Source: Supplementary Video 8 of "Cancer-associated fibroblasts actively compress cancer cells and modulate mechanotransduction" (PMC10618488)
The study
The authors examine how CAFs, contractile cells of the tumour stroma, interact mechanically with cancer cells, using mouse intestinal tumours, co-cultures and force measurements.

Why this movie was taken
To compare tissue displacement after two-photon laser cuts in living tumour slices with normal or altered myosin II. Cuts are made in the stroma, perpendicular to its boundary with cancer cells. Panels, left to right: control; blebbistatin (myosin II inhibitor; 50 µM para-nitroblebbistatin, 2.5 h); tumour with myosin IIA-knockout CAFs (cancer cells keep myosin IIA). Green: cancer cells (nuclear GFP) and, in the right panel, also knockout CAFs (membrane GFP). Magenta: stroma (membrane tdTomato). White bar: cut. Dashed cyan: cancer cell outline. Solid cyan: measurement regions. White arrows: tissue displacement relative to just before the cut; yellow arrows: region averages, apparently not to scale. Imaged every 2 s, from 10 s before the cut (t = 0), 50 s in total. Scale bar 100 µm; scale arrow 1 µm. Opens with a title card.

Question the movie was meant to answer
After the cut, how far and in which direction do cancer cells and stroma move, and does this differ among the three conditions?

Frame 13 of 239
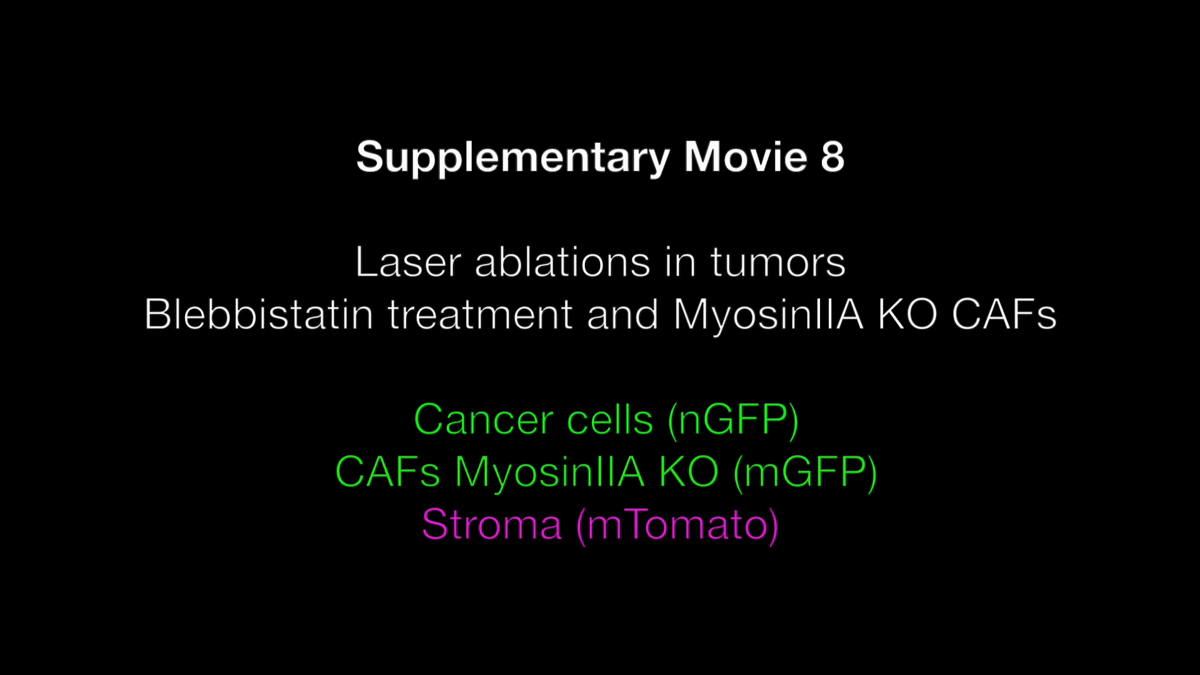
The system is a living slice of mouse intestinal tumour, in which clusters of cancer cells, marked by nuclear GFP, sit against a stroma marked by membrane tdTomato and containing CAFs, other stromal cells and extracellular matrix. In other work, CAFs assemble actin bundles on which myosin II motors pull, and adhesions pass that pull to the matrix and to neighbouring cells. If CAFs encircle a cancer cell cluster as a connected contractile layer, they should carry tension along the boundary and press inward on the cells they enclose.

A cut through the stroma breaks that load path. Stored tension should make the severed stroma recoil within seconds, and cancer cells held under compression should then shift toward the opening; slack tissue should barely move. Blebbistatin blocks myosin II motor activity in every cell type, whereas the knockout removes myosin IIA only from CAFs, so comparing them asks whether CAFs themselves generate the stress. Residual movement could still come from matrix elasticity, growth pressure or, in the knockout, other myosin II isoforms and unrecombined stromal cells.

No tissue is visible yet: this title card only names the perturbations and labels, so the tumours' mechanical state remains unknown.

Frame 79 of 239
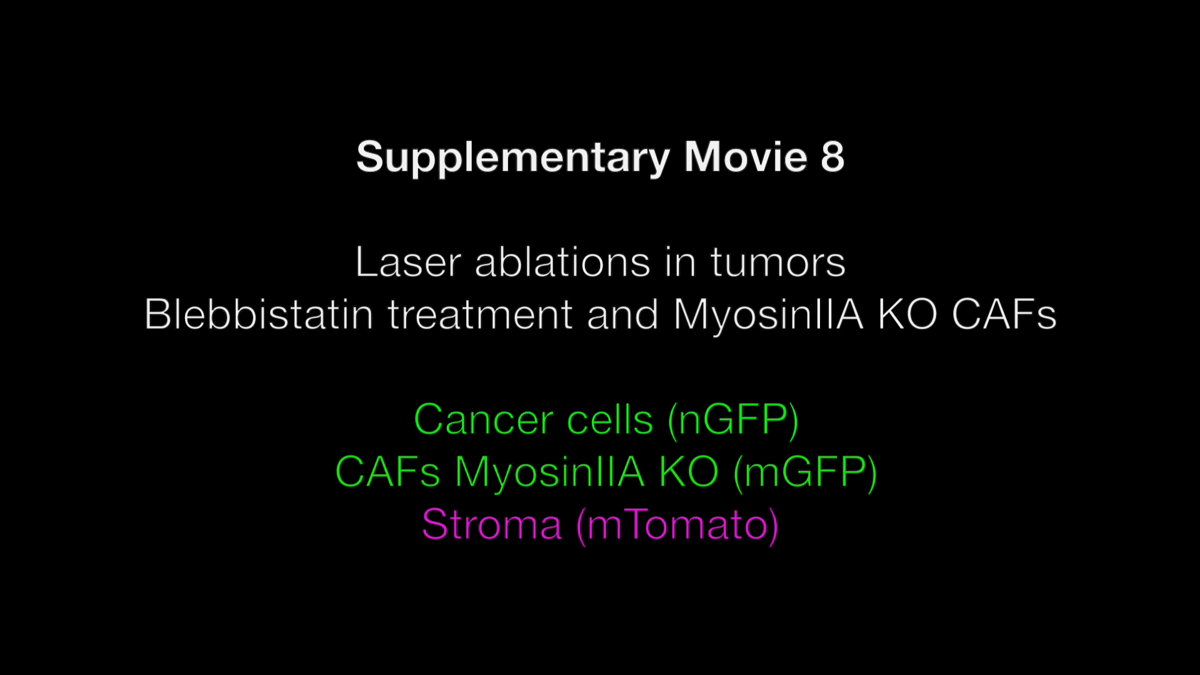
The tumour slices have still not appeared: the title card is unchanged over this interval, so neither cancer cells nor stroma can yet be judged tense, compressed or slack, and no experimental time has passed for the tissue.

One point from the labels will matter for reading the knockout tumour. Membrane GFP marks the CAFs that lost myosin IIA, while the cancer cells carry GFP in their nuclei, so an outlined, elongated cell in the stroma should be a recombined CAF and a rounded nuclear signal a cancer cell. Stromal cells that keep only membrane tdTomato probably still have myosin IIA. How completely knockout CAFs fill the stroma around the cut will therefore limit how strongly any loss of recoil there can be assigned to CAF contractility.

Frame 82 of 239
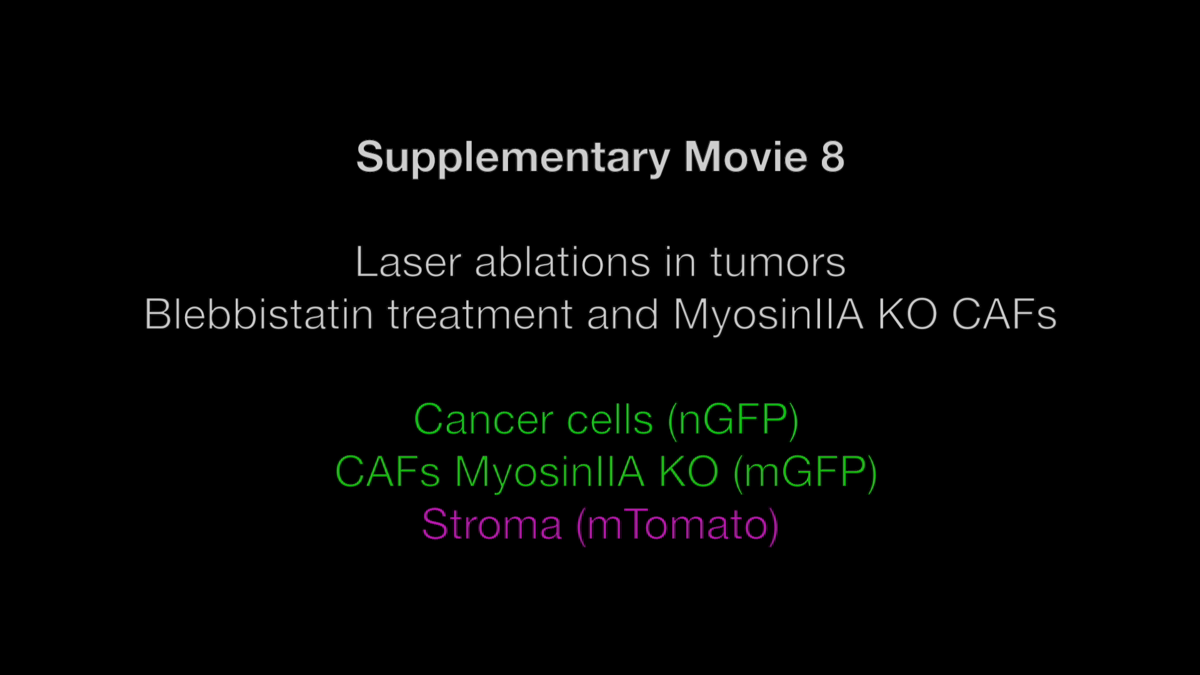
The tumour slices remain out of view: the title card is only beginning to fade, so no cell has moved, no cut has been made, and the dimming of the label text says nothing about GFP or tdTomato in the tissue.

When the tissue appears, the 10 s before the cut will serve as each slice's own baseline. Myosin-driven remodelling by CAFs usually takes minutes to hours, so intact stroma and cancer cells should hold nearly still over those seconds. Any steady shift before the cut would more likely be slice drift or relaxation, and would have to be set apart from recoil. A displacement that starts at the cut and points consistently relative to it would instead indicate stress already stored in the tissue.

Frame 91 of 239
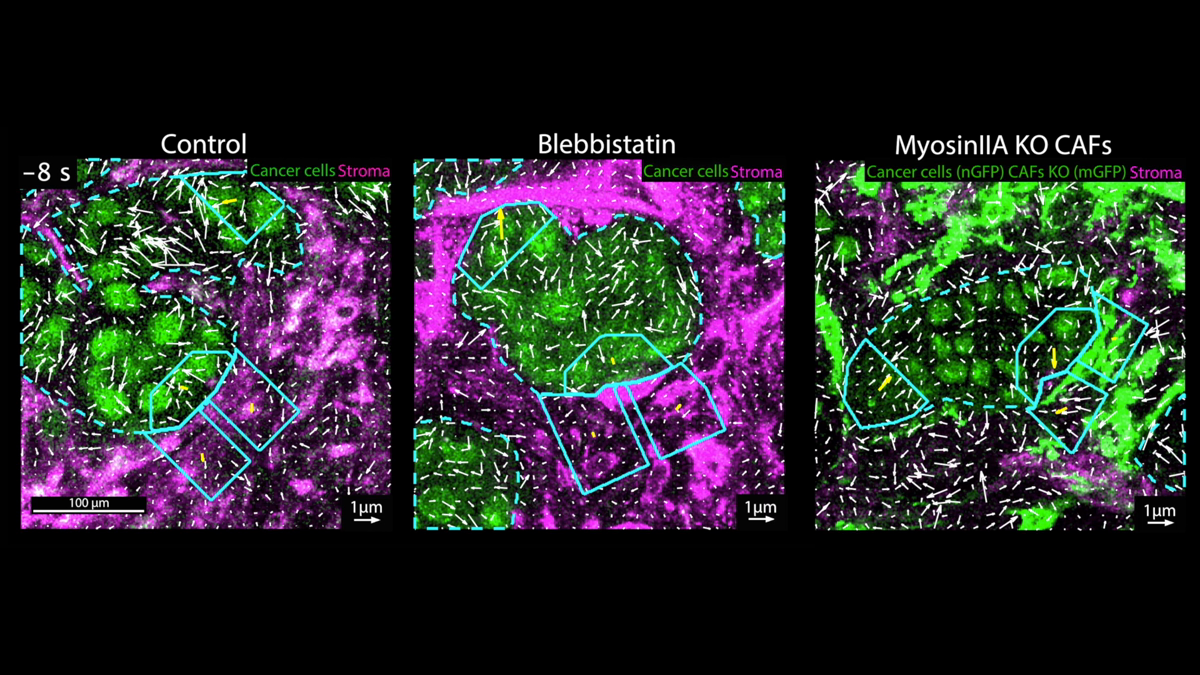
Before any cut, at −8 s, the three tumours look close to mechanical balance: stromal cells and matrix are nearly still, as expected if contractile forces are borne by intact attachments. Stillness alone cannot distinguish balanced tension from slack tissue. In the control and blebbistatin slices, stromal displacements are mostly tiny, while those inside the cancer clusters are longer but point in mixed directions. Sparse, grainy nuclear GFP probably makes cancer cell tracking noisier, so I would not read this as cell migration; one patch in the control's more distant cancer lobe looks more aligned and could be local drift.

In every slice, rounded cancer clusters lie within stroma, an arrangement that would let CAFs squeeze them. In the knockout tumour, elongated membrane-GFP strands, probably recombined CAFs, are unevenly placed around the planned cut. They fill about two thirds of one stromal region to be measured but less than a fifth of the other, which is dim in both markers. The two flanks therefore test different tissue: one is mostly CAFs without myosin IIA, while the other may be largely matrix or weakly labelled cells.

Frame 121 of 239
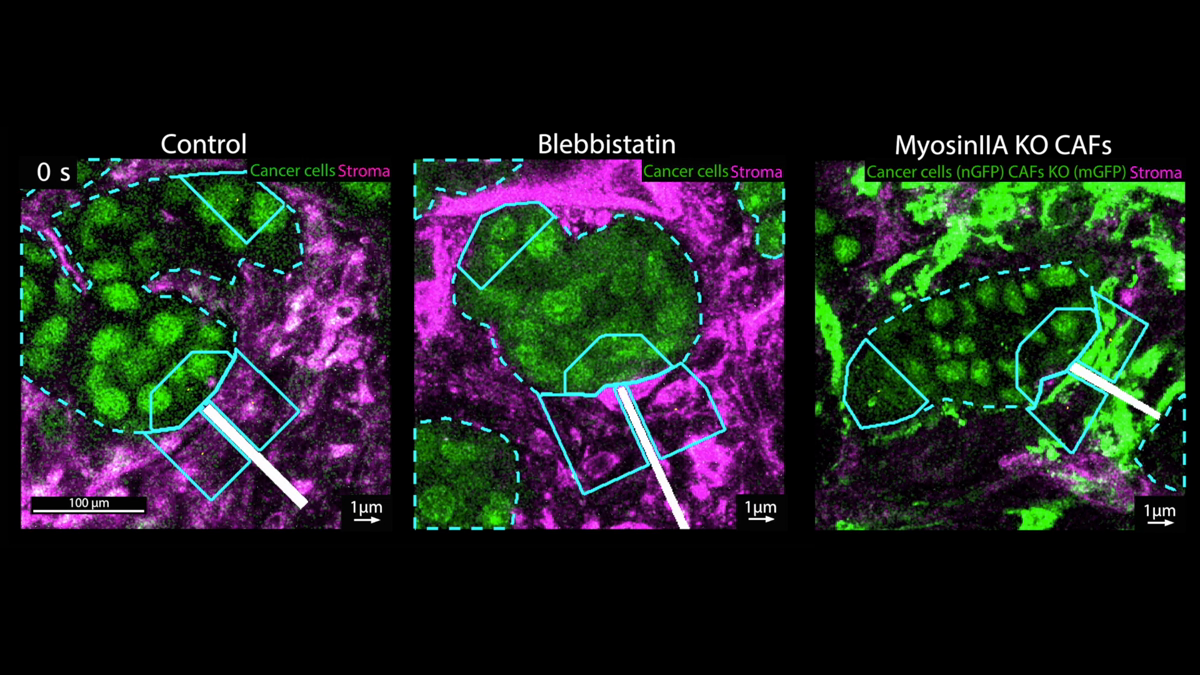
The intact tumours keep their mechanical balance up to the cut: over the last 8 s, no cancer cluster or stromal region moves steadily in one direction. In the control, cancer cells nearest the planned cut seem to shift toward the stroma at −6 s, but that reverses or vanishes by −2 s. It is the largest average in any region before the cut, and it appears without any injury, so a single time point from these cells cannot show recoil; only a displacement that persists can. The stromal averages beside the planned cuts fluctuate much less. The aligned patch I thought might be drift also loses its direction, so tracking noise is likelier.

At 0 s the stroma is marked as severed, from each cluster's edge outward. Missing arrows here probably mean this is the zero reference, not that tissue resisted the cut; no recoil or opening is evident. In the knockout tumour the cut crosses membrane-GFP strands, so it tests the recombined CAFs directly. It is about 0.7 times as long as the control cut, assuming equal magnification, and a shorter cut could release less tension whatever the CAFs' contractility.

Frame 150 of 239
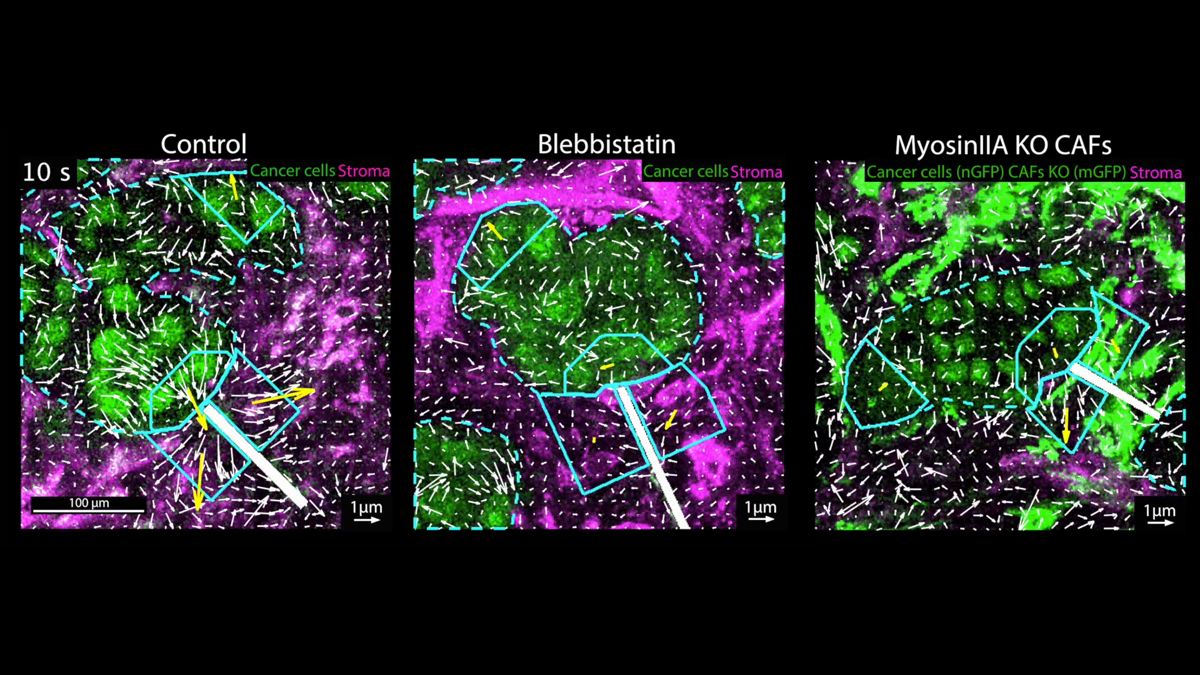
In the control tumour, the severed stroma springs apart while the cancer cells next to it move toward the gap, as expected if a tensed stromal layer had been squeezing the cluster. Both stromal flanks retract by 2 s, also sliding somewhat outward from the cluster, and stay displaced through 10 s, so most of this recoil is fast and probably elastic. Cancer cells at the cut also respond by 2 s, and coherent movement then spreads deeper into the cluster by 6 to 10 s, perhaps slowed by viscous drag between cells. The distant cancer region shows no steady direction, so slice drift is unlikely.

With blebbistatin, a long cut yields no recoil: one flank hardly moves, the other creeps toward the cut and outward along it, and the cancer cells' small average keeps turning. Laser damage or passive elasticity alone therefore does not explain the control recoil; myosin II activity probably maintains the tension. In the knockout tumour, nearby cancer cells barely move. The flank poor in membrane GFP moves away from the cut, but the flank packed with recombined CAFs shifts a shorter way along and toward it. The flanks thus separate only weakly and partly move together, so local slice movement may add to any residual tension.

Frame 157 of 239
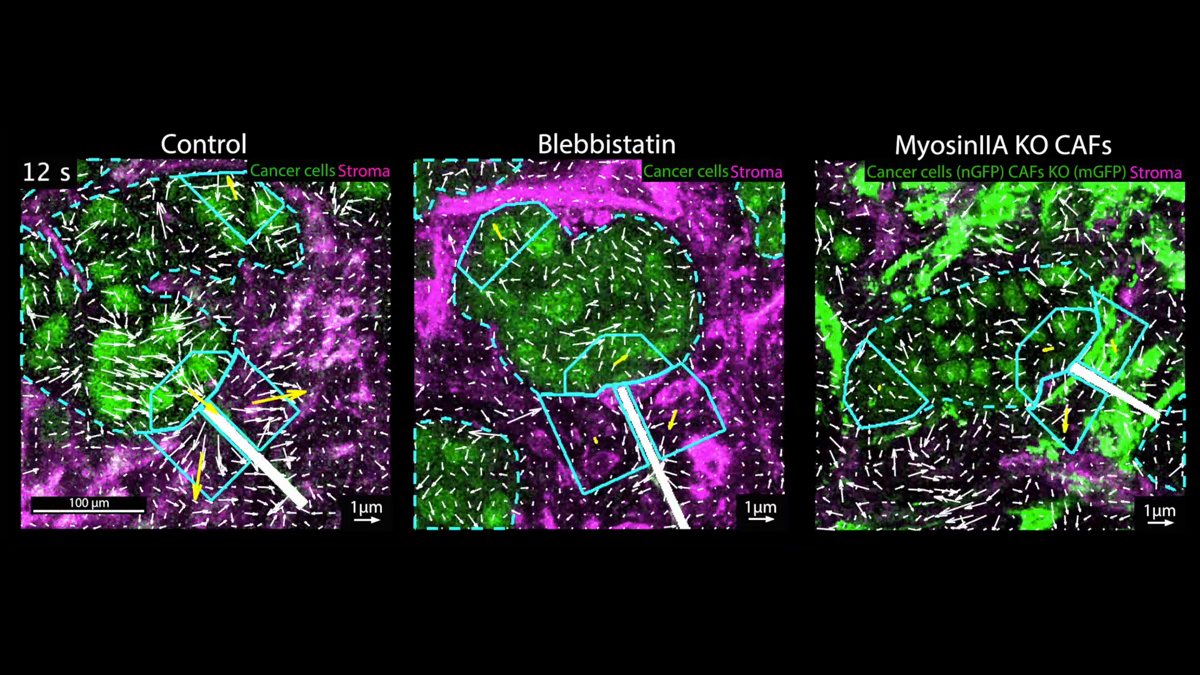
The control tumour has largely finished its fast recoil and is holding a new mechanical balance. Between 10 and 12 s both stromal flanks stay retracted from the cut, with averages that are no longer than before. Because displacement is measured from just before the cut, this plateau suggests the elastic tension was spent early; CAFs pulling actively would probably keep widening the gap. Cancer cells beside the cut still lie displaced toward it, their average now aligned more closely with the cut, and deeper GFP-positive cells also point that way. The distant cancer region keeps a small displacement away from the cut, so whole-slice drift cannot explain this.

With blebbistatin, cancer cells near the cut move no more than those far away, leaving no clear sign of released compression. In the knockout tumour, one flank's modest retraction persists, while the nearby cancer cells' small average changes direction. Long arrows in its dim stroma reorganise within 2 s, so they are probably tracking noise.

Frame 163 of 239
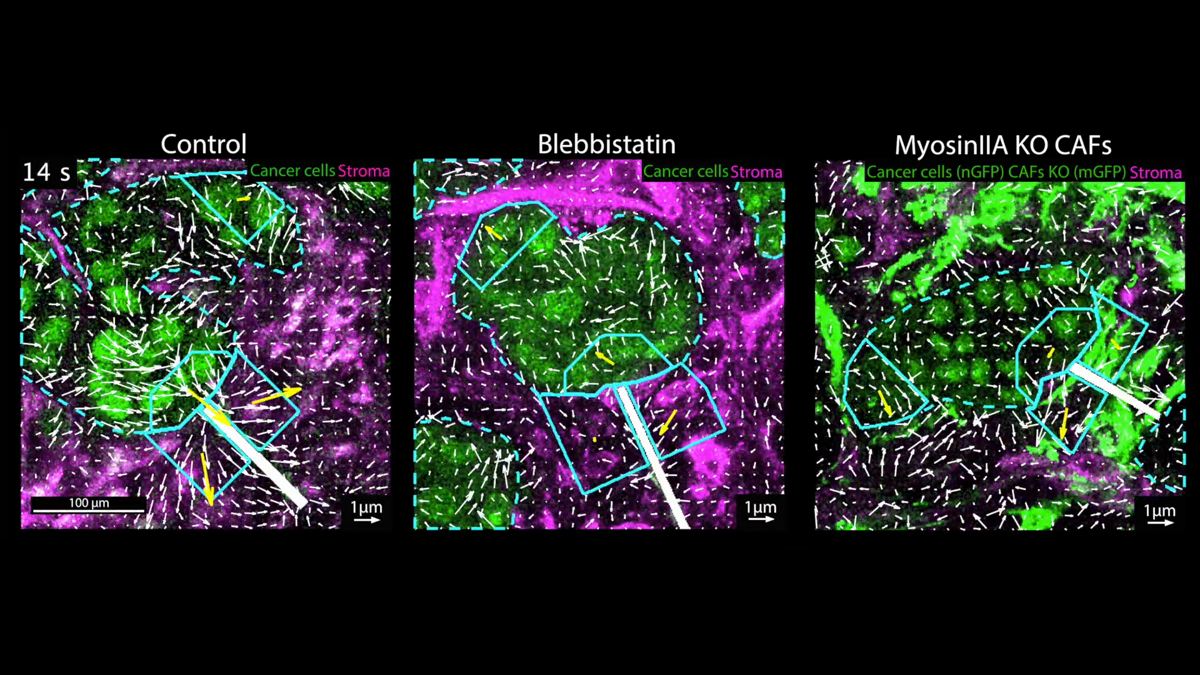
The control tumour keeps its new balance: at 14 s both severed flanks remain retracted about as far as at 12 s, and cancer cells beside the cut still lie displaced toward it, with coherent displacement reaching deeper into the cluster. The stromal tension therefore looks mostly spent, while the cancer cells hold the position they took as compression was relieved. The distant region's small average has turned, so my reading of a maintained displacement away from the cut was too strong; it is probably noise.

With blebbistatin, one flank's average grows, but it points mainly toward the cut and partly outward along it, as it has since 6 s. This is opposite to recoil and too steady for random noise, so slow local drift is likelier. The nearby cancer cells' average changes direction again. In the knockout tumour, one flank still retracts while cancer cells at the cut barely move. The distant cancer region suddenly shifts more than they do, although cells in between show no matching motion. Force transmitted from the cut is thus unlikely; local slice movement or tracking error fits better.

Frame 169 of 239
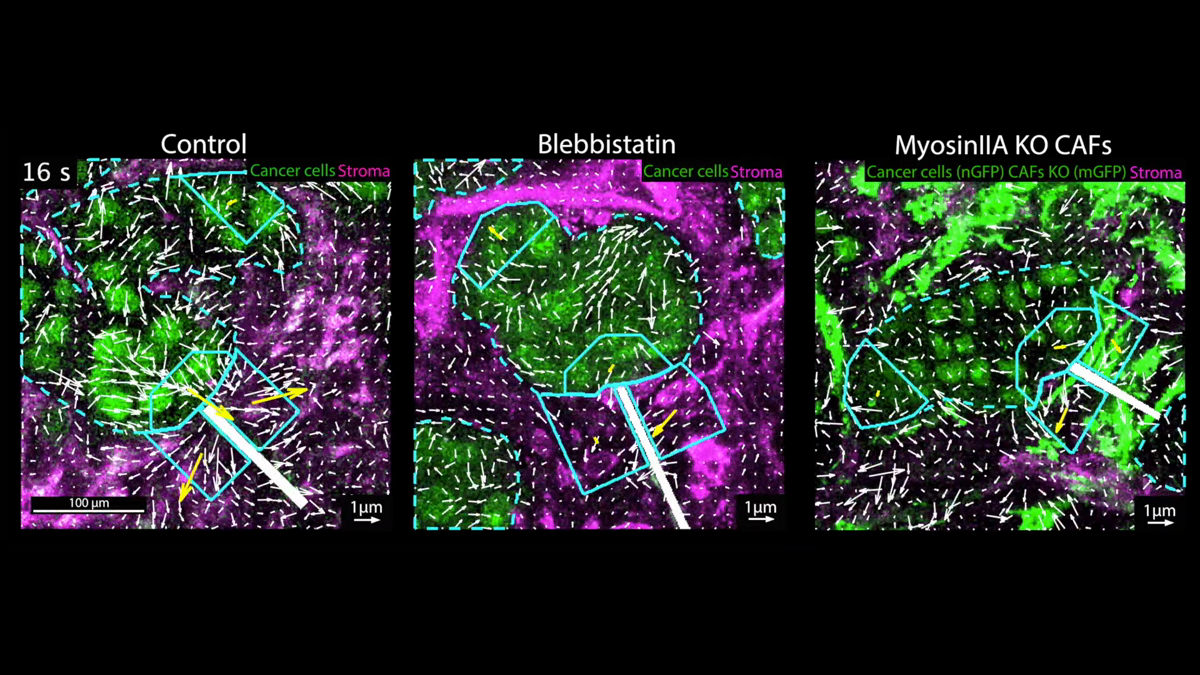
The control tumour still holds the balance it reached after recoil. From 14 to 16 s both stromal flanks stay retracted with little change in length, although one average turns to lie more nearly perpendicular to the cut. Cancer cells at the cut remain displaced toward it, so there is no sign that the stroma has pulled closed or re-tensed. Any CAF repair of the broken load path would probably take longer.

In the knockout tumour, the distant cancer region's sudden shift has nearly vanished, which favours tracking error over transmitted force or lasting slice movement. One flank's retraction persists, while the nearby cancer cells' small average turns again, so sustained decompression remains unsupported.

With blebbistatin, displacements become locally aligned deep in the cluster, but cancer cells at the cut show only a small, redirected average. Relief of compression should be strongest beside the cut, so this patch is probably noise or local drift. The moving flank's average lengthens again and points mostly toward the cut, opposite to recoil, as expected of local drift rather than released tension.

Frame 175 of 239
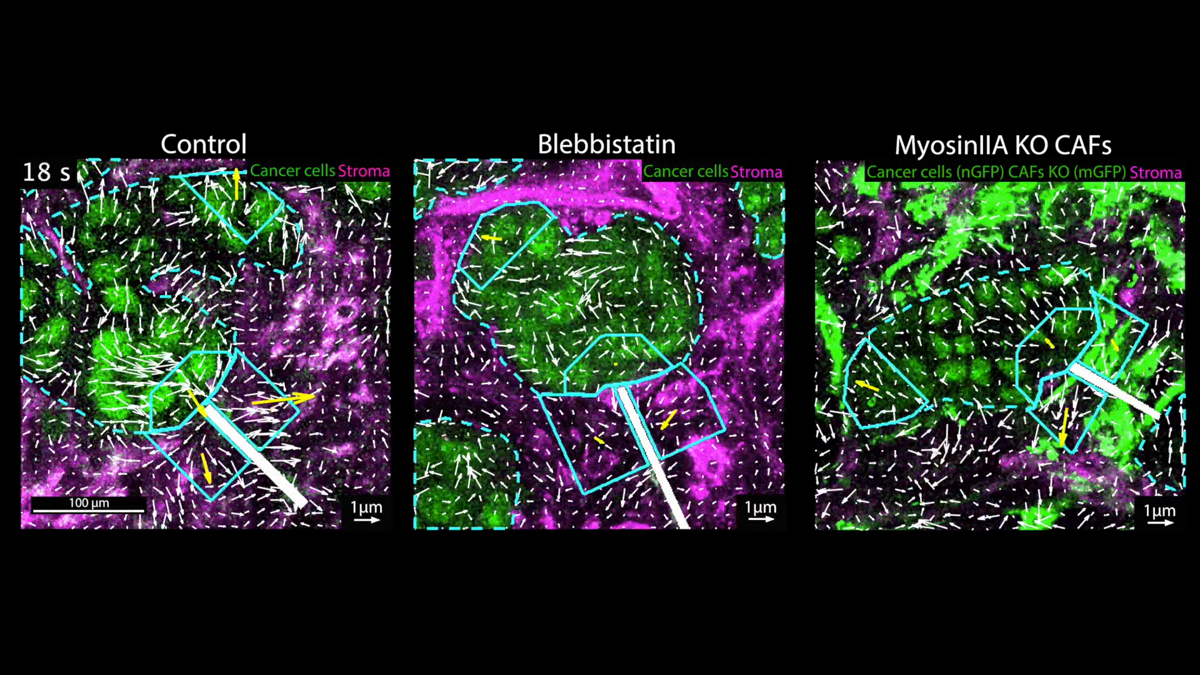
The control tumour largely keeps its post-recoil balance, though its two stromal flanks no longer match. At 18 s one flank stays as retracted as before, while the other's average has shortened and turned. This could be slight relaxation, but one time point cannot separate that from noise, and cancer cells beside the cut still lie displaced toward it. The distant cancer region now shifts away from the cut, probably local fluctuation because its average keeps changing.

In the knockout tumour, cancer cells across much of the cluster now point away from the cut, including those nearest it. Relieved compression should move them the other way, so local drift or shared tracking error is likelier. One stromal flank's retraction has lengthened in a different direction, so this drift does not explain it; residual tension remains plausible.

With blebbistatin, the flank averages shrink and cancer cells at the cut show almost none, while the aligned patch deep in the cluster changes direction, supporting noise rather than release.

